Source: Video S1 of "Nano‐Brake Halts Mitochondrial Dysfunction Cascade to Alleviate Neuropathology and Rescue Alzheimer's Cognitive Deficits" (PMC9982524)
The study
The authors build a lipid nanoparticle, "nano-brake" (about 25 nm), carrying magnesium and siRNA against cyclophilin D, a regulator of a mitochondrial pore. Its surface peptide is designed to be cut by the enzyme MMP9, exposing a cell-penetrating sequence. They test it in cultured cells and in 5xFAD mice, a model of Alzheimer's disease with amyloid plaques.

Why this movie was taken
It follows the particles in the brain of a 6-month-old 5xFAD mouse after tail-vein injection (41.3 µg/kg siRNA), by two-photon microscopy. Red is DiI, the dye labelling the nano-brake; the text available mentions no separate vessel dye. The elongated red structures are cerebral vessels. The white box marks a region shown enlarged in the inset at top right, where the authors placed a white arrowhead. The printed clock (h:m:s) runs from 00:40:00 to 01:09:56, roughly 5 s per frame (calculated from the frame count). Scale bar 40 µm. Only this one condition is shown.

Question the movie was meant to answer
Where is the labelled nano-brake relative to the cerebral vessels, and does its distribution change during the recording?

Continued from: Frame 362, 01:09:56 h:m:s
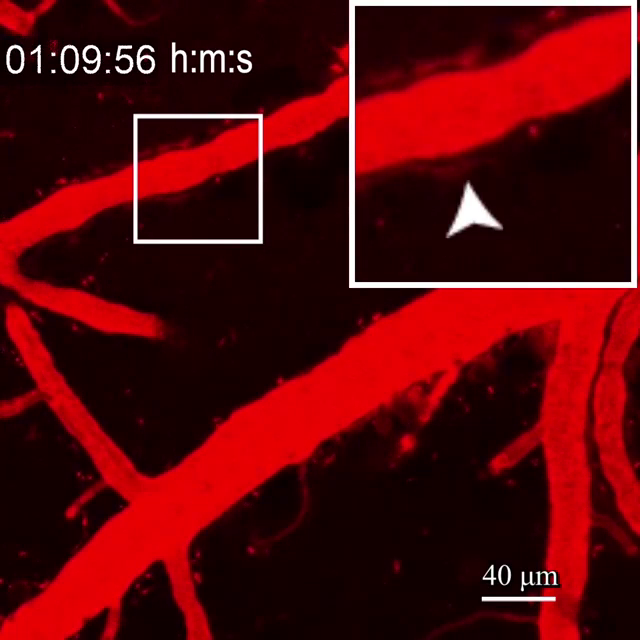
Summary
The cerebral vessels carry DiI-labelled nano-brake past a blood-brain barrier that normally stops 25 nm particles passing between endothelial cells. From 00:40:00 to 01:09:56 the trunk and branches stay filled, so label persists in blood 40 to 70 minutes after injection, although saturation could hide partial clearance. Tissue between vessels stays dark; the background rises by no more than about 1% of the vessel signal, too little to call a leak.

At the arrowhead, a wall-side spot and faint band become distinguishable from about 00:43:40. The spot's gap from the lumen widens by one to two micrometres until about 00:51:20, then holds. The band peaks around 00:52, weakens by about a third, and partly recovers by 01:09:32. On the opposite wall, a streak outside the lumen appears from about 01:01 and extends along the vessel until about 01:07. Label held in the wall or perivascular cells, seen as the tissue drifts by roughly 10 µm and changes focus, fits best.

Two fine vessels show blood cells interrupting labelled plasma. The curved capillary below the trunk has moving gaps until about 00:50:50, then one fixed gap for over twelve minutes, and is continuous at the end. The side vessel empties and refills in abrupt steps, last between 01:07:08 and 01:08:28.

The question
The movie answers partly. Location is clear: most detectable label remains inside vessels in every frame, including 00:40:00 and 01:09:56. Distribution changes little overall, but signal outside the boxed vessel is easier to see at 00:55:12 (arrowhead side), 01:06:40 and 01:09:56 (opposite wall) than at 00:40:00. That is compatible with some label reaching the wall or perivascular space. The arrowhead band does not grow steadily, no other wall I measured gains as the opposite streak does, and I cannot follow label into the tissue. Drift, focus changes, possible autofluorescence and the lack of a vessel dye or control particle prevent a firm claim of crossing. DiI also cannot show whether siRNA or intact particles accompany it.

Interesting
1. A perivascular layer may hold label: spots and streaks line both walls of the boxed vessel and move with it, and the opposite streak appears during the recording. In other mice, targeted nanoparticles cross mainly at post-capillary venules, where a perivascular space lets them move on (PMC8257611). Entry here is a guess; a sheath drifting into focus is at least as likely, and some spots could be lipofuscin. A pre-injection image, z-stacks, a second plasma dye and CD206 staining would test this.

2. Label stays in plasma beyond an hour: particles may circulate for a long time, or DiI may have moved to lipoproteins. Persistence is clear; the carrier is unknown. Timed blood samples, fractionated and assayed for both DiI and siRNA, would separate these.

3. A capillary probably stalls for over twelve minutes: a dark gap about 5 µm long stays fixed where labelled plasma had passed before. Motionless dark patches define stalls in other Alzheimer's-model mice (PMC7455035), where adhering neutrophils cause most of them (PMC7303150), and stalls can last minutes (PMC12340613). I am fairly confident that blood cells interrupt the label, less so of a complete stop, because the picture renews only about every 15 seconds and focus drifts. Fast line scans, z-stacks and labelled neutrophils would distinguish these.

